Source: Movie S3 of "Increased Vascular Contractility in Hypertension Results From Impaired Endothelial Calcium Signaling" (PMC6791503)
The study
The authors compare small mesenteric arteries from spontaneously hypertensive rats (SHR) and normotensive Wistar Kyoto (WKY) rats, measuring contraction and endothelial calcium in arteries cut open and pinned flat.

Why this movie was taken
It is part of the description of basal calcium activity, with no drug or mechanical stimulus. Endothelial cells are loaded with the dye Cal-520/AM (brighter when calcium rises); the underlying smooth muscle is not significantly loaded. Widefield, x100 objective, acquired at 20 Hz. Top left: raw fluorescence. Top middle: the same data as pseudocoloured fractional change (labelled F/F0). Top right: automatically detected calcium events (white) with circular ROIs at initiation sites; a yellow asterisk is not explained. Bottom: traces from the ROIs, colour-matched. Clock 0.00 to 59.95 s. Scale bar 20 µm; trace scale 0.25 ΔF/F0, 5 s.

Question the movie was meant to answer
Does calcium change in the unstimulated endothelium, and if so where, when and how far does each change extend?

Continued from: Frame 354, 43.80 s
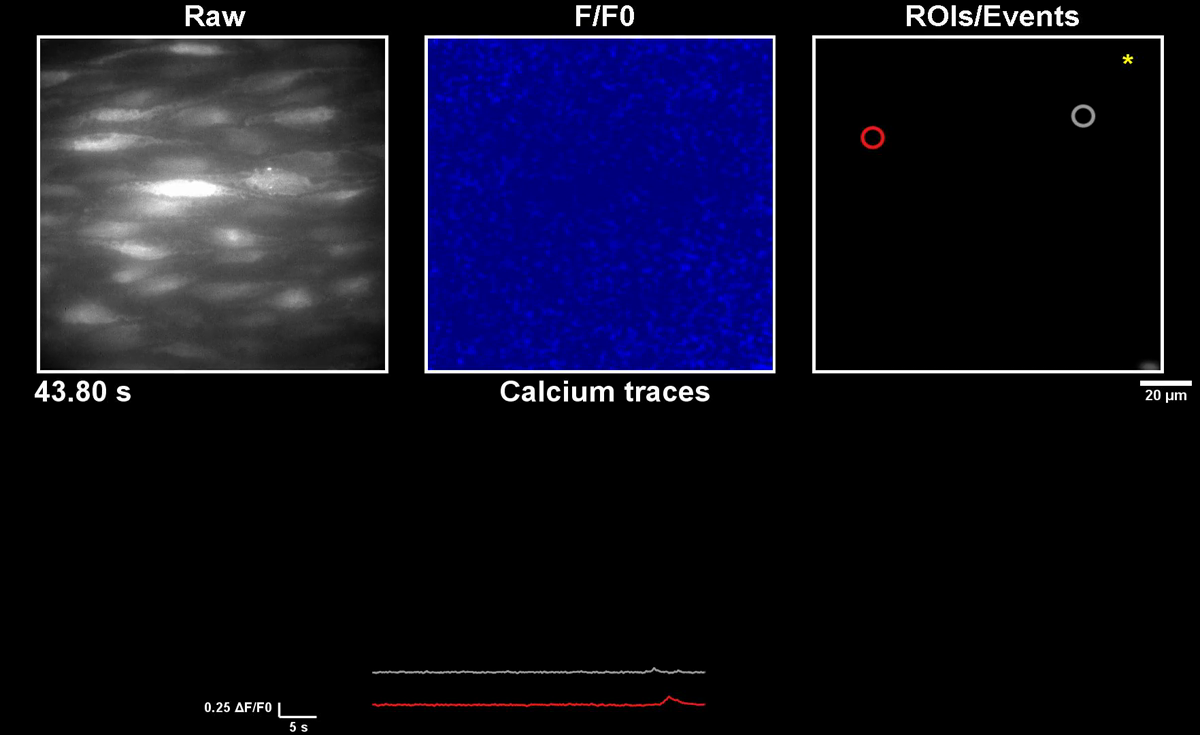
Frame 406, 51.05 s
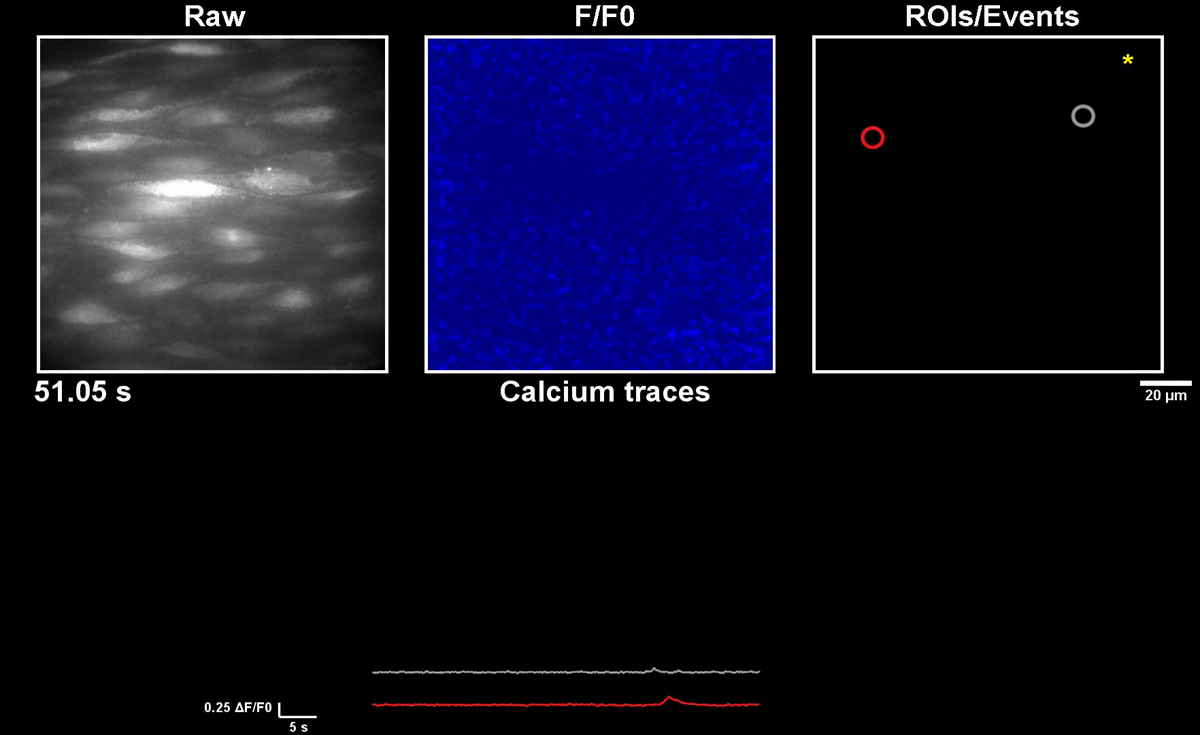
The endothelium returns to its earlier pattern: one microdomain keeps firing while the rest of the visible sheet rests. The repeating site starts up at about 47.0 s, has a compact Cal-520 peak of normal height at 47.35 s, detected over roughly 15 µm and out to the field edge, and clears by about 48.1 s. It was quiet throughout the time before, so it fired about 5.3 s after its last onset, the same interval as the one before. That is slower than in the first half minute, but full-sized, so refilling or recovery is still keeping pace.

The second and third sites show no clear new event in their traces. Their lower activity suggests that excitability differs between microdomains, perhaps through channel number or local IP3 level, and the third site's larger release has not started a series. The second site's silence after this firing again favours coincidence over coupling.

The faint corner detection at 43.80 s did not develop, so noise is now the likelier reading, although a weak event centred outside the field remains possible.

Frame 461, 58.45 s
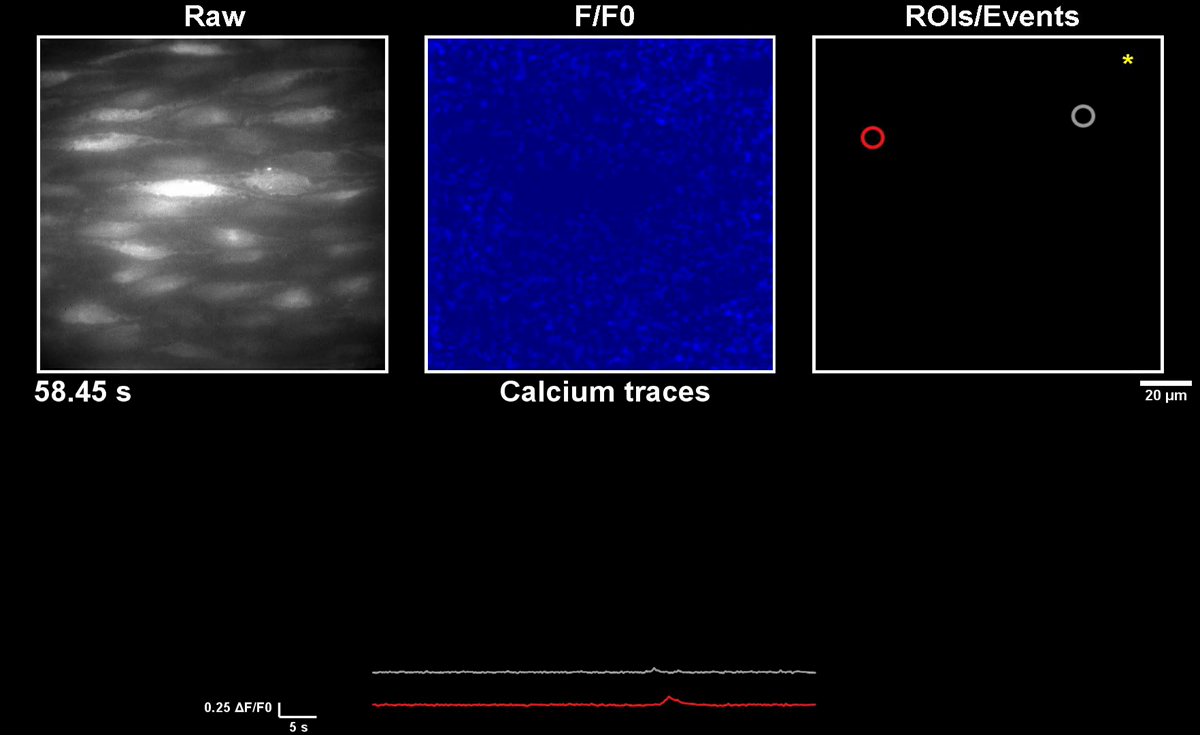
The repeating microdomain is still active near the end of the minute, but it is firing less often. Cal-520 is at baseline there at 52.25 and 53.60 s, starts up at about 53.8 s, reaches its usual height at 54.25 s over roughly 15 µm along the cell axis and has cleared by about 55.1 s. The low, diffuse signal at 54.70 s is the fading tail of this full-sized event. It starts about 6.8 s after the previous onset, the longest interval of the recording. A slower recovery or a lower chance of triggering could explain the gap; unchanged size argues against a cluster that is running out of calcium.

The third site's trace stays flat. The second shows only a bump barely above noise at about 53.8 s, never detected as an event. Unstimulated calcium signalling here is therefore real but sparse: one microdomain fires repeatedly, two others have clearly fired once each, a mid-sheet spot rose weakly at about 36.0 s, and no rise has visibly spread through the sheet. Whether release or entry drives it remains open in this recording; in rat mesenteric endothelium such basal events depend on IP3 receptors and store calcium (PMC6341391).

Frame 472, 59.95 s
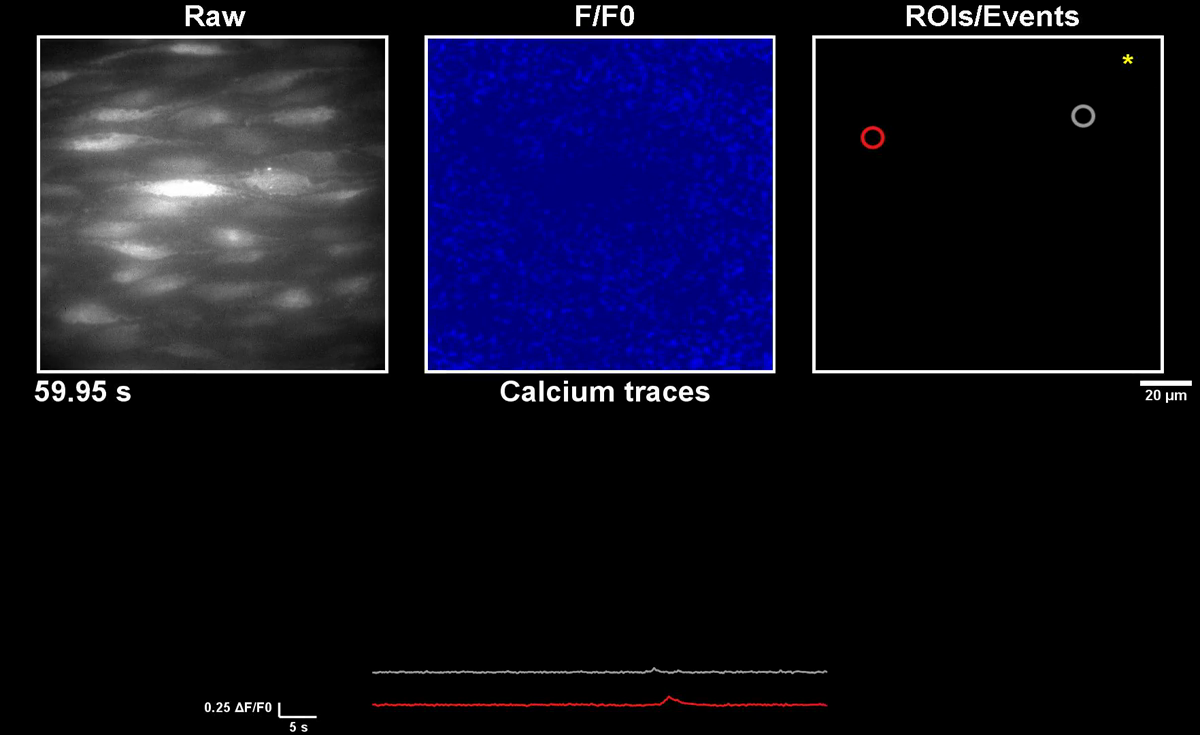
The endothelium ends the minute at rest, with no site releasing or admitting detectable calcium. From 58.45 to 59.95 s Cal-520 stays at baseline, F/F0 shows only flickering noise, no event is detected and both traces are flat within noise. The repeating microdomain last began an event at about 53.8 s, so just over 6 s without firing is still shorter than its longest interval, 6.8 s, and does not show that it has stopped.

Over the minute, then, unstimulated calcium signalling is sparse and local: one site fires 14 times, the second and third fire once each, and the largest event is detected over about 43 µm along the cell axis, with its half-height region about 20 by 10 µm as it fades. Resting cells probably stay below the threshold for regenerative spread, with only a few channel clusters excitable enough to open. Neither the calcium source nor any effect of hypertension can be judged from this recording alone.

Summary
Resting endothelial cells keep cytosolic calcium low, and brief openings of channel clusters raise it locally until pumps and diffusion clear it. In this hypertensive endothelium one microdomain near the field edge fires 14 times in the minute. Its rises span roughly 15 µm and last about 1 to 2 s. Onsets are 3.3 to 4.3 s apart until about 25 s, then irregular, 2 to nearly 7 s apart. Two events, near 31.5 and 34.75 s, reach only about two thirds and half of the usual height before full size returns. For over 35 s the rest of the visible sheet is almost silent. A weak mid-sheet rise then peaks near 36.0 s, a small event starts at the second site by 36.95 s, and the third site begins at about 37.0 s. The third site's calcium doubles about every 0.28 s until 38.5 s, peaks at about 38.9 s and is detected over about 43 µm along the cell axis. It then decays with a time constant of about 1.2 s until about 43.5 s. That course fits self-amplifying opening of channels, then closure and slow pumping. The repeating site last fires from 53.8 to 55.1 s, and the sheet ends at rest.

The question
Calcium does change in the unstimulated endothelium, at a few fixed places while most cells stay quiet. The movie answers this clearly for the visible field. The 0.00 s frame shows the small repeating site. The 38.80 s frame shows the largest event, confined to one elongated region whose half-height core lies within one loaded cell, and 41.50 s shows it fading. The final traces show one clear event at each marked site. Extent is answered only partly: no wave crosses the sheet, but cell borders are not resolved, entry into an adjacent cell is not excluded, and the repeating site meets the field edge. The repeating site has no trace, so its timing rests on the F/F0 images. Calcium source and vessel function are not addressed. The matching normotensive recording marks nine sites, but one field from each strain cannot show a hypertensive difference.

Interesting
1. Four places become active between about 35.6 and 37.0 s, three of them previously silent. This could be chance or a shared trigger, such as a messenger passing through gap junctions. The tissue did not visibly move then, which argues against a mechanical disturbance. Confidence in a link is low: the second and third sites start almost together about 75 µm apart, too fast for a wave, and only one of the repeating site's 14 firings was followed by a detected event at the second. Tests: compare many recordings with time-shuffled events, and block gap junctions.

2. One microdomain fires far more often than the rest; basal sites in rat mesenteric endothelium average under two events per minute (PMC6341391). It may have more channels or higher local IP3, or lie at a myoendothelial projection, near which such events preferentially start (PMC6341391). The recurrence is certain, the cause unknown. Tests: inhibit IP3 receptors, phospholipase C or TRPV4 separately, then stain the same site for receptors and holes in the internal elastic lamina.

3. The third event grows over nearly 2 s and decays about four times more slowly than the repeating site's events, and its brightest region slides about 6 µm toward the marked ROI as it fades. A larger load filling the cell, uneven pumping or late-opening channels could explain this; confidence in the shift is good down to 41 s, lower after that, because the signal nears threshold. Tests: faster confocal imaging, and slowing SERCA.

